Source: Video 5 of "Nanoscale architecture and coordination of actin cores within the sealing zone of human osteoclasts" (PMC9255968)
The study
The authors use super-resolution microscopy to examine how actin structures are arranged and behave in the sealing zone, the actin-rich adhesion structure with which osteoclasts enclose the bone area they degrade. It contains many small F-actin cores (podosome cores).

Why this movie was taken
To view F-actin over time alongside an adhesion protein. A living human osteoclast, derived from blood monocytes and plated on bovine bone, expresses LifeAct-mCherry (F-actin) and paxillin-GFP (adhesion complexes). It was imaged by random illumination microscopy (RIM). Left panel: LifeAct (red) over paxillin (green); the paxillin is one still image from the start, so only red can change. The caption also says LifeAct-GFP; the frame label says LifeAct-mCh. Right panel: rate of LifeAct fluorescence change, from subtracting successive time points, then smoothing in space and time; orange is rising, blue falling, black near zero (scale -1 to +1 A.U./s). Images every 2.4 s, clock 0.0 to 88.8 s; scale bar 5 µm.

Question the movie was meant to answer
How does F-actin content change over time across the sealing zone, and how do these changes relate in space to one another and to paxillin?

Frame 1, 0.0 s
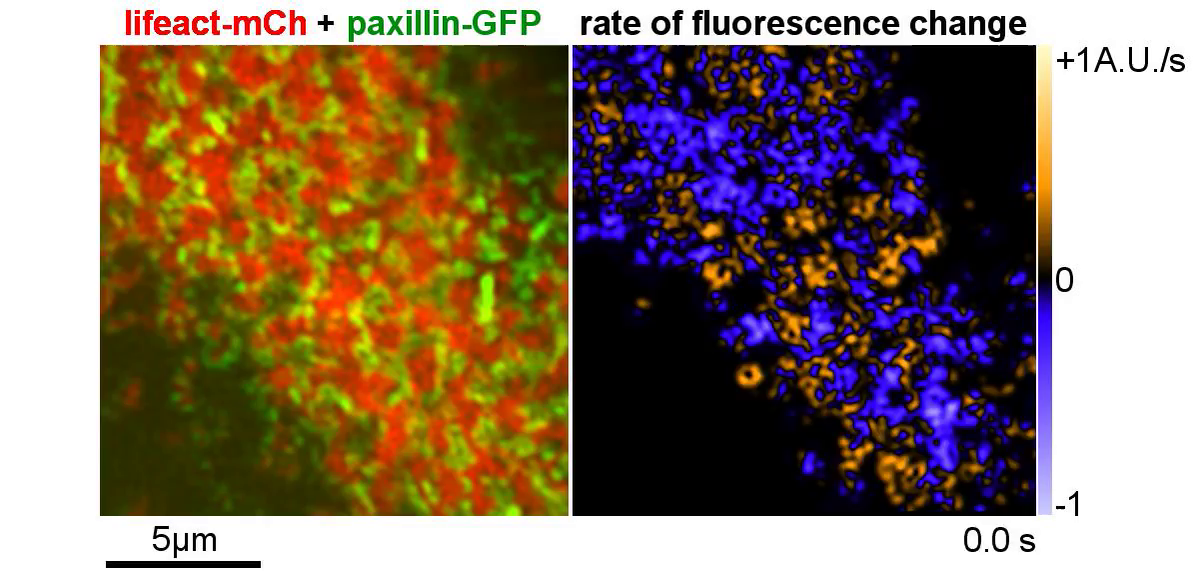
This osteoclast is gripping bone through its sealing zone, the adhesive belt that encloses the area to be degraded so that secreted acid and proteases stay in place. The belt crosses the field as a band several micrometres wide, packed with LifeAct-labelled F-actin cores. Paxillin, an adaptor of integrin adhesions, fills the gaps as a mesh around and between groups of cores, with a few longer streaks near one edge. In podosomes generally, Arp2/3-driven polymerization builds the core and pushes on the substrate, while actomyosin filaments link it to surrounding adhesions and to neighbouring cores, so a core's F-actin content reflects a balance of assembly and loss.

The experiment asks whether that balance shifts core by core or in neighbourhoods. At this first time point the belt is intact but not at rest: gains and losses coexist. Losses dominate a stretch toward one end, gains gather in clumps near the middle, and many of these patches look wider than a single core. That suggests neighbouring cores may change together, though the map's smoothing could merge some of them, and one time point cannot show persistence. The paxillin still can only show where adhesions stood at the start.

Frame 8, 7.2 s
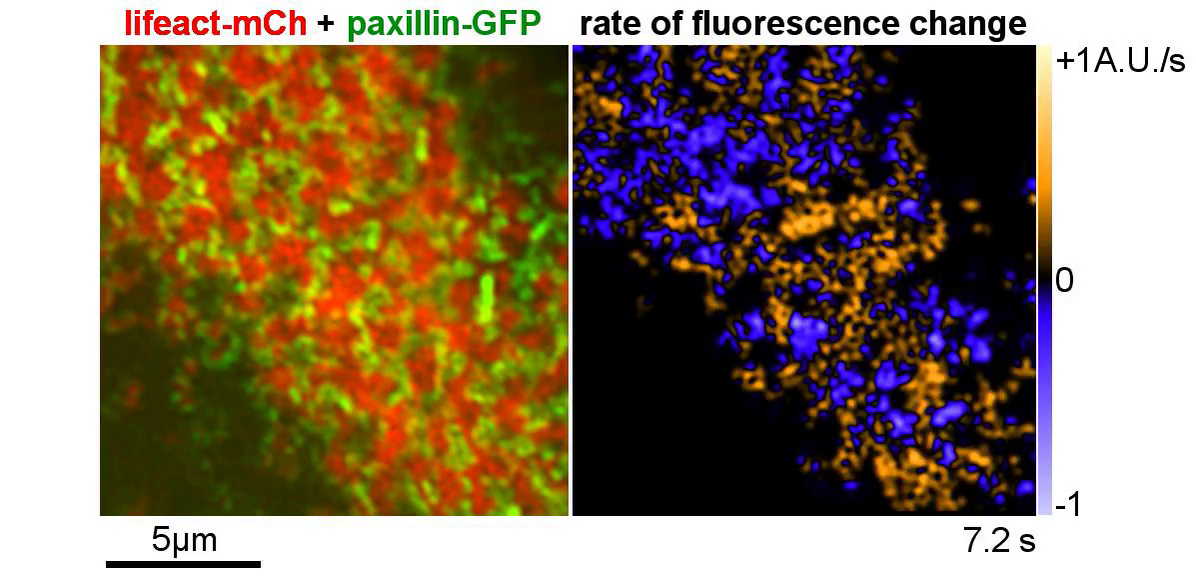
Neighbouring cores are shifting their actin balance together, over regions several cores wide. The scattered gains in the middle of the belt have merged into a nearly continuous zone spanning much of its width, with the strongest gain in a short row of adjacent patches. Next to it, the loss-dominated neighbourhood has persisted, while farther along the belt, the other large area of loss has broken into smaller patches as gains spread between them. An isolated ring of gain at the belt's edge has dimmed and partly closed, but that small structure is still gaining F-actin.

The LifeAct pattern itself barely changes, so cores are probably adjusting their F-actin content in place rather than forming or dissolving. Because losses persist beside gains, a uniform brightness or focus drift cannot explain the map. Shared tension through actomyosin links, or a local signal to Arp2/3, could coordinate neighbours, but neither is visible here. Temporal smoothing also prolongs apparent persistence, so 7 s is weak evidence for lasting domains.

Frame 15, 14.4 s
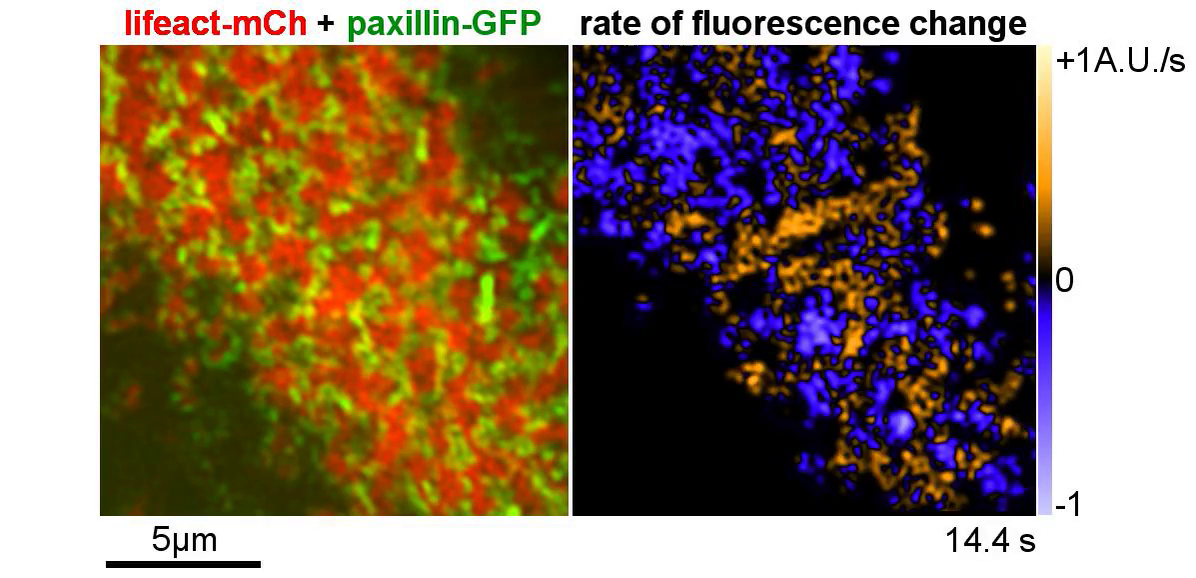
Groups of neighbouring cores are keeping the same direction of F-actin change for many seconds, while the borders of those groups are redrawn. The short row of strong gain has lengthened into an oblique band several micrometres long, reaching across much of the belt, and a second strip of gain has sharpened beside the loss patch farther along. That patch, wider than a typical core, has kept losing LifeAct signal since the last note. Elsewhere the cooperation is looser: losses now break up the broad gain zone near the belt's edge and the gain cluster toward the far end.

Sliding cores could also pair gain with loss, but the LifeAct pattern stays put and these domains are wide, so local shifts in assembly and disassembly fit better. Adjacent opposite domains might reflect cores sharing tension or a limited actin supply; the map cannot distinguish these. Bleaching could slightly favour losses, but not create the growing band.

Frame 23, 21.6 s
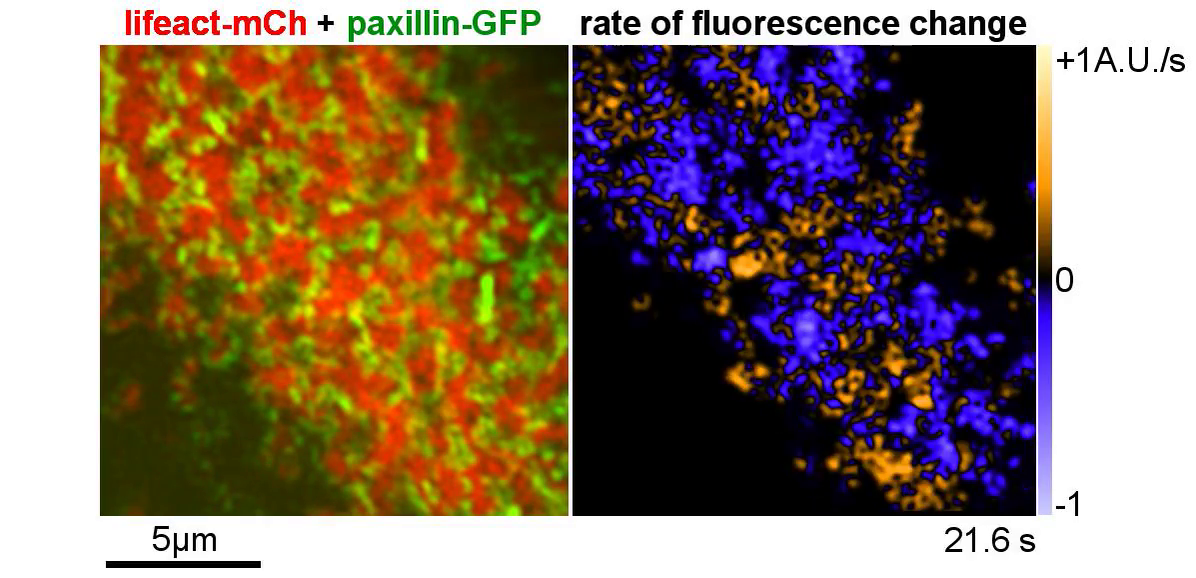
The oblique band of cores gaining F-actin has lost its coordination: assembly has faded along most of its length and losses now interrupt it. Near the belt's edge, its end has instead condensed into a strong focus of gain about 1 µm across, directly beside an equally compact focus of loss. Such a tight pair could be neighbouring cores in opposite phases, or a small sideways shift of actin. The LifeAct structures around the pair show no measurable shift, so opposite phases fit better, although actin passing between the two would look similar.

Elsewhere, a mixed region on the far side of the faded band has become a broad loss domain, while cores toward the opposite end have strengthened into a patch of gain. The central loss patch has been losing F-actin since the first seconds, about 20 s in all, although the gain strip beside it has dispersed, so these neighbours need not reverse together. Cores probably synchronize locally and transiently, with different neighbourhoods keeping different timing. The belt keeps its layout, but these slow imbalances are beginning to alter how much LifeAct individual neighbourhoods hold.

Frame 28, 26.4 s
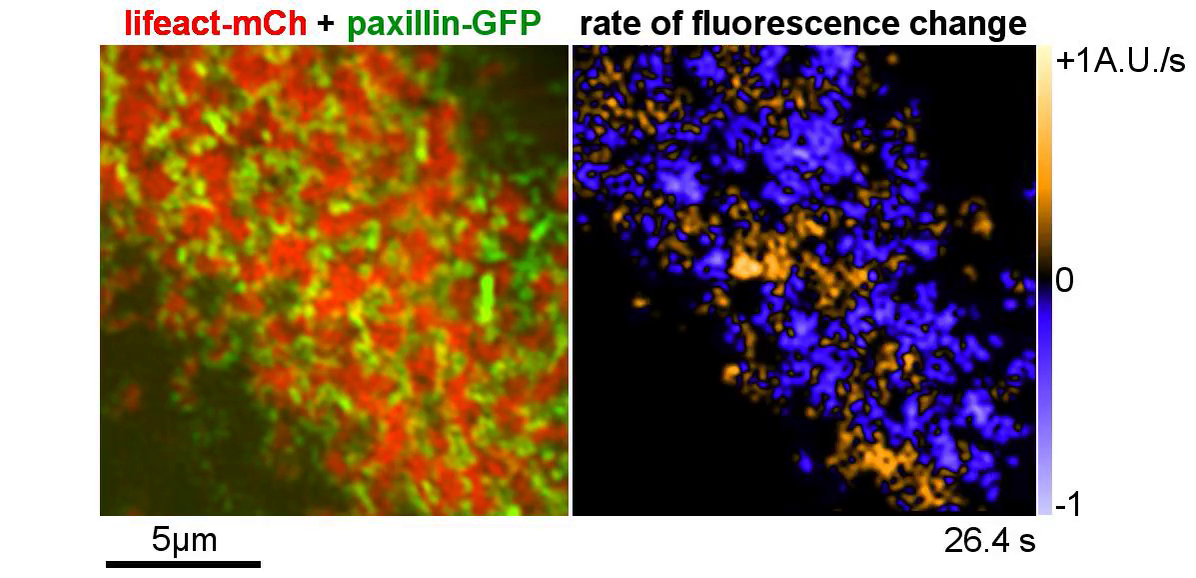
Cores around the strong focus at the belt's edge have joined it in gaining F-actin. The focus brightened over about 5 s, and weaker gains beside it filled in to form a domain roughly 4 µm long reaching into the belt. Its compact loss partner weakened meanwhile, which argues against sliding actin as the main cause and favours net local assembly.

On both sides of this domain, losses have consolidated. One loss domain has intensified across about 3 µm, and the gain strip along the nearby outer edge has given way to losses. The long-lived central loss patch has lost its sharp peak, but losses now run from it into the neighbouring region, so disassembly there is less focal and more widely shared. The gain patch toward the far end persists.

Groups of cores thus alternate along the belt between gain and loss, as expected if coupling is local. The wider losses could include some bleaching or focus drift, but the growing gain domain could not come from bleaching.

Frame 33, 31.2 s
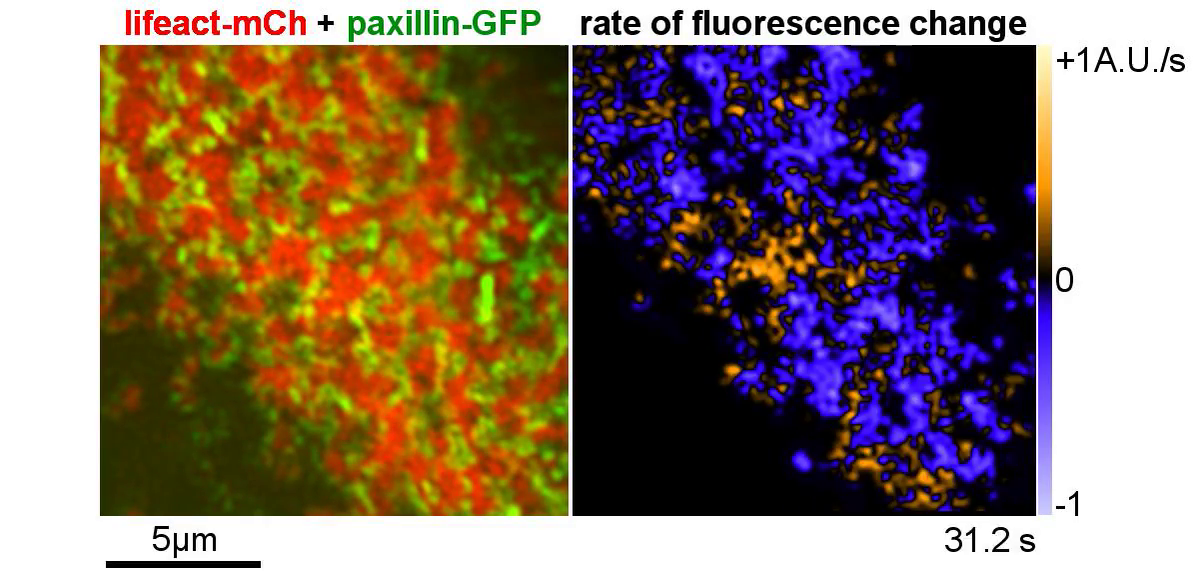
Net F-actin loss is now spreading through cores over much of the belt, leaving the gain domain near its edge as the main group still assembling. The strong focus there lost its peak within about 2.4 s, but its cores mostly still gain LifeAct signal, so assembly has slowed rather than reversed. The LifeAct there is visibly brighter than before the focus formed, so this phase has added F-actin that the cores are keeping. The strongest gain now lies about 1 µm farther into the belt, and a new patch has appeared on the domain's other flank. Assembly may be passing between neighbouring cores, or they may simply peak at different times.

Farther along, small islands of gain have shrunk or turned to loss, joining the central losses into a domain several micrometres long. The far-end gain patch is also breaking up; its cores had been gaining F-actin on balance since the movie began, most strongly from about 19 to 26 s. With losses this widespread, bleaching or focus drift could contribute, but their uneven strength and the surviving gain domain still point to local regulation. The cores themselves show no sideways movement.

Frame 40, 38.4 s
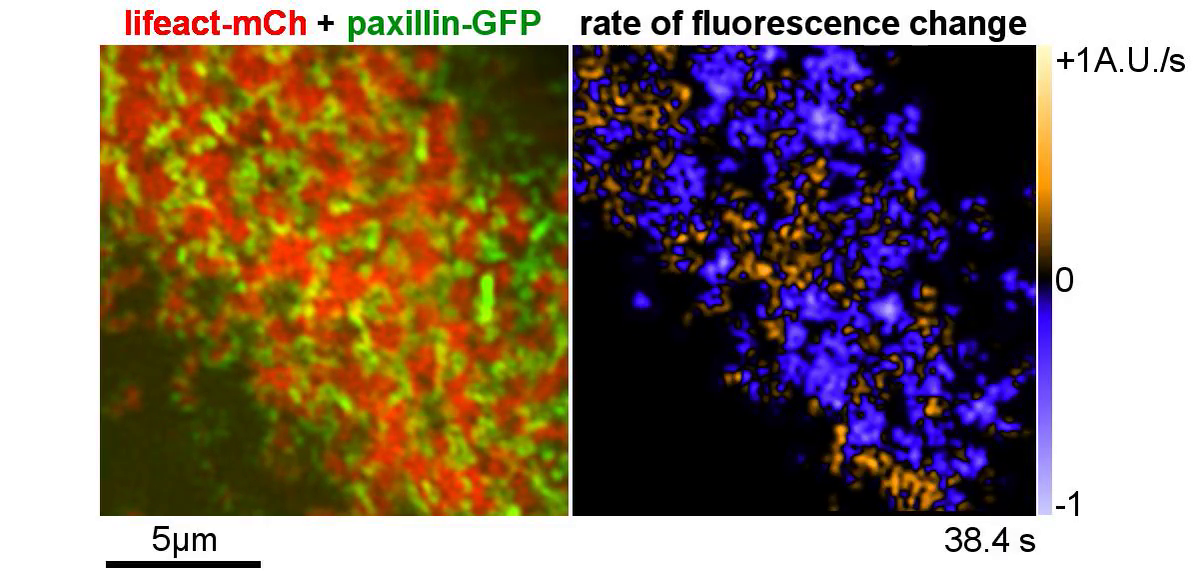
Belt-wide F-actin loss has just passed its peak: around 36 s net loss covered more than three times as much of the belt as net gain, and by 38.4 s the imbalance has begun to ease. The gain domain near the belt's edge is winding down without reversing as a unit: its cores still mostly gain F-actin, about 17 s after the focus first condensed there, but more weakly and in a looser network. As its peak faded, weak gains appeared in cores farther across the belt, where losses had dominated. This modestly supports assembly passing between neighbours, though staggered independent timing would look similar. Beside the domain, a spot about 1 µm across has deepened into loss, so adjacent cores can still diverge.

Near one end of the belt, a mixed region has become a gain domain roughly 3 µm wide, mostly within the last 5 s. At the opposite end, edge cores dipped and then strengthened into a compact band of gain. Meanwhile, loss domains persist on both sides of the fading group. New gains far apart argue against bleaching as the main driver and probably reflect several neighbourhoods fluctuating on their own timing. The belt's layout persists, but its fine LifeAct pattern has drifted clearly from the first frame without any sideways slip, as expected if cores gain and lose F-actin in place.

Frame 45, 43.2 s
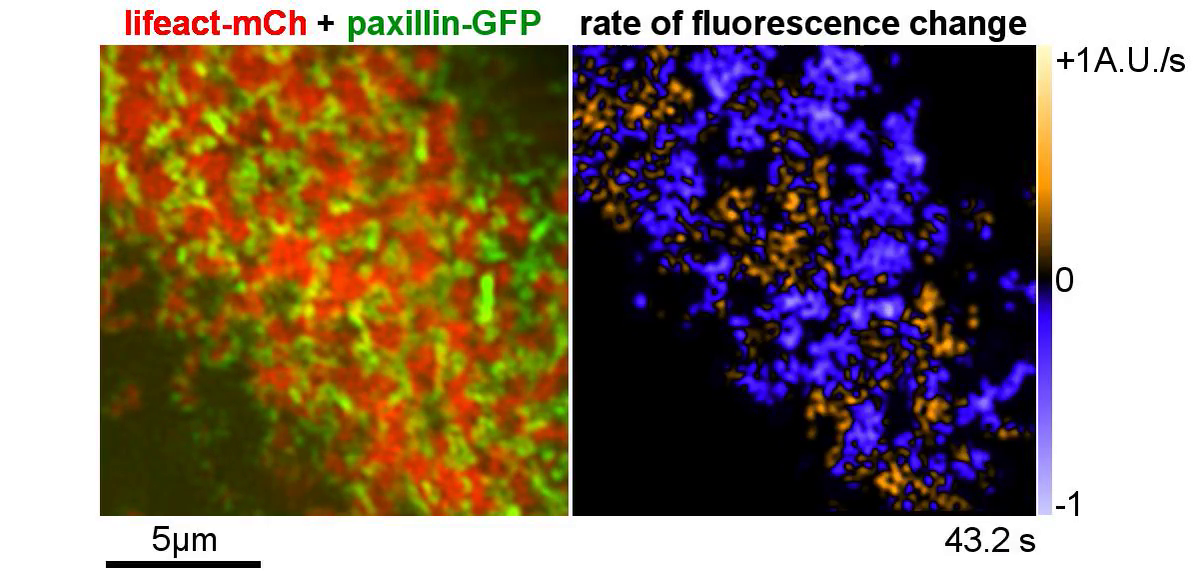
Assembly has shifted inward within the fading gain domain: its cores at the belt's edge weaken and partly turn to loss, while cores farther across the belt gain F-actin. The inner gains strengthened by 40.8 s while the edge cores were still gaining, and the edge faded mainly afterward. The domain was therefore not simply winding down, as I wrote last time. This overlapping handover fits coupling between neighbours, but independent timing remains possible.

Beside it, scattered losses have merged into a domain about 2 µm wide. Near the opposite edge of the belt, isolated spots of gain have grown into a group roughly 2–3 µm long, leaving losses between two assembling groups. The large loss patch between the original domain and the far end is breaking up as small gains invade its flank, and the gain groups at both ends are fragmenting. The LifeAct cores show no comparable displacement, so local changes in actin turnover remain likelier than sliding.

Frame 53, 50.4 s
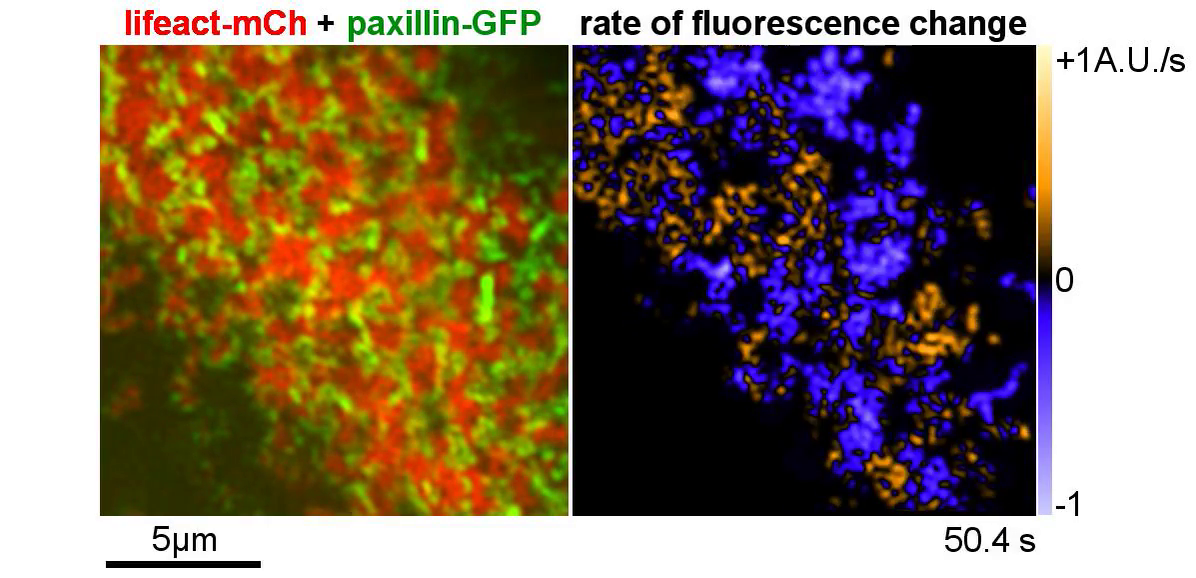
Cores in two separate neighbourhoods have come into phase, so net F-actin assembly now spans a loose zone nearly 10 µm long. The strip of loss between the central gain group and the group at one end of the belt began to weaken around 45.6 s, was close to balance by 48.0 s and tips slightly into gain by 50.4 s. The end group, which I had described as fragmenting, has therefore regrown. Small losses still perforate the zone, so its cores are only partly synchronized.

Across the belt, losses along the opposite edge have been at their strongest since about 46 s, and the LifeAct there has dimmed visibly: one neighbourhood roughly 1.5 µm across has lost about a fifth of its displayed signal since the thirties of seconds. Farther along that edge, the young gain group has strengthened and widened inward to about 3 µm, with a strong loss patch still separating it from the central group. Toward the far end, one small gain group has given way to loss. A gradual focus tilt could favour gain on one side, but not this patchwork. The strip probably switched by local coupling or its own rhythm, as its cores show no visible displacement.

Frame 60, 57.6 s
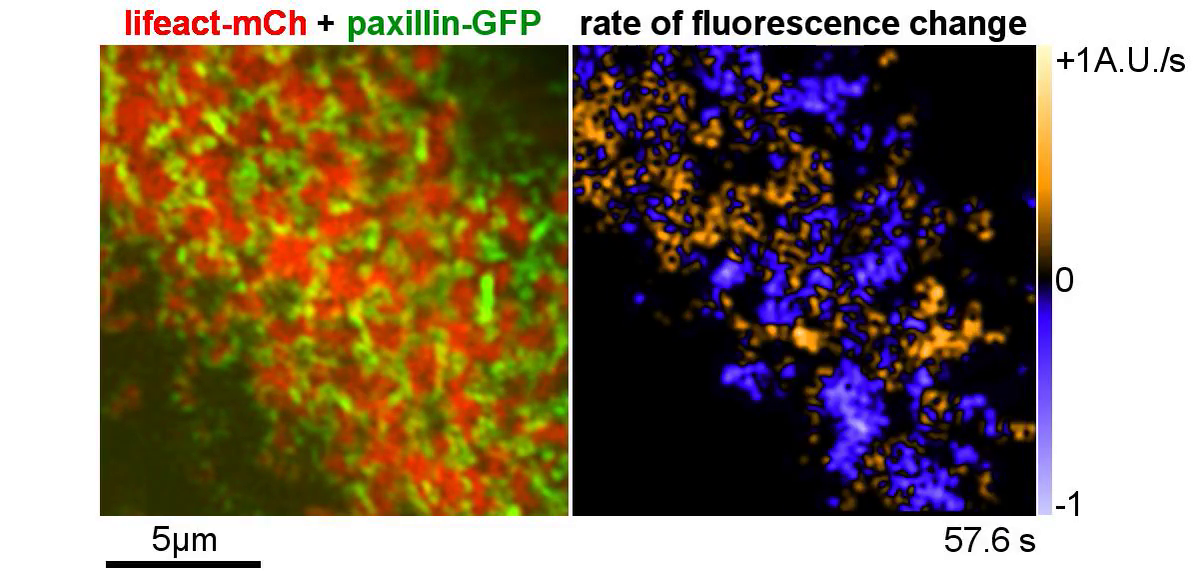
Assembly is starting in cores across the belt from the young gain group, so two groups now form a broken row of net F-actin gain within a region previously dominated by loss. Scattered gains appeared there by 52.8 s, and by 57.6 s they had condensed into a strong focus about 1 µm across. This is the central neighbourhood that lost F-actin for most of the first 48 s, dimming by roughly two-fifths in displayed LifeAct, so these cores are refilling after a long depletion. The young group itself strengthened early and stayed high. The two remain separated by mixed cores, so whether assembly is spreading between them or each group follows its own rhythm is unresolved.

Just farther along the belt, cores moved the other way: losses deepened into a domain roughly 2–3 µm long by 55.2 s, and the small gain group beyond it dissolved. Meanwhile, the long gain zone persisted, and the losses facing it along the opposite edge weakened and shrank. Disassembly is slowing there, but part of that edge has already lost about a third of its LifeAct signal, leaving a dim notch. These opposite trends, without visible core displacement, argue against focus drift and fit neighbourhoods whose actin turnover is only locally synchronized.

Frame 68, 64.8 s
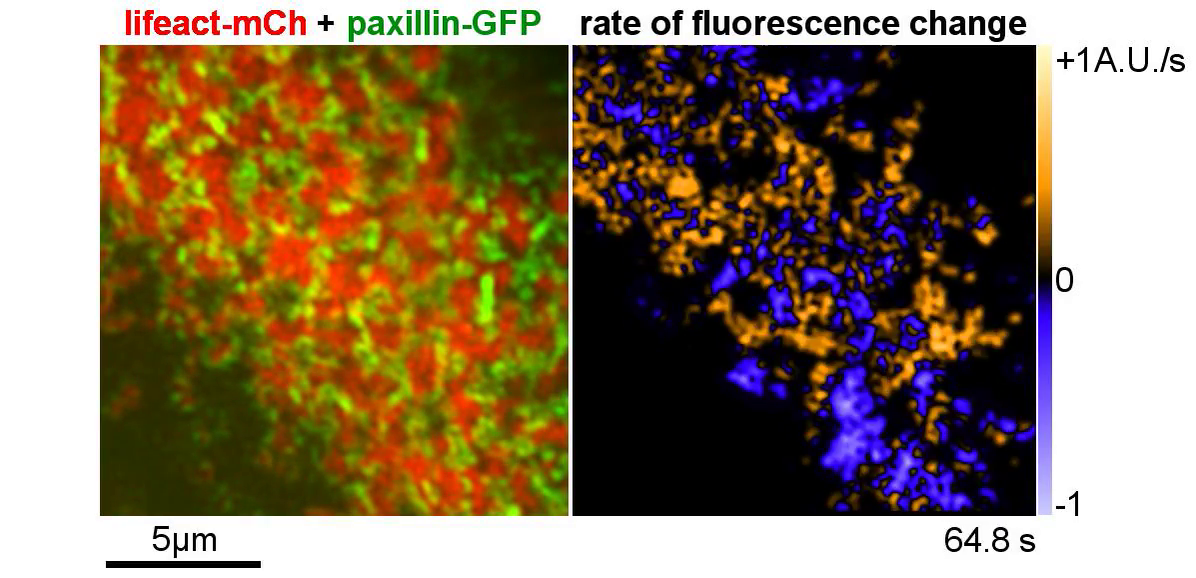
Net assembly is spreading among neighbouring cores, and the losses that separated the assembling groups are breaking up, so gains now cover about twice as much of the belt as losses. The newly condensed focus across the belt from the young gain group began extending toward the nearby edge by 60.0 s. It became a strip roughly 3–4 µm long by 64.8 s, while its peak softened. Gain thus passed from one hotspot to a wider row, as coupled cores might behave, although staggered independent timing could look the same.

Between this row and the long gain zone, loss patches held until about 62.4 s and then fragmented into a fine mixture of gains and losses. Across the belt, the opposite edge has begun to gain F-actin beside a shrinking loss patch, but its depleted notch has not refilled. At the end of the long zone, a compact focus strengthened while small losses appeared nearby, so that zone remains only partly synchronized.

The loss domain farther along has been strong for nearly 15 s, after weaker losses there since about 31 s, and its LifeAct has dimmed. This argues against a uniform focus or brightness shift. Structures show little sideways movement, but the fine LifeAct pattern now only partly matches the first frame, so sustained local gain and loss are remodelling the actin within a belt that keeps its position.

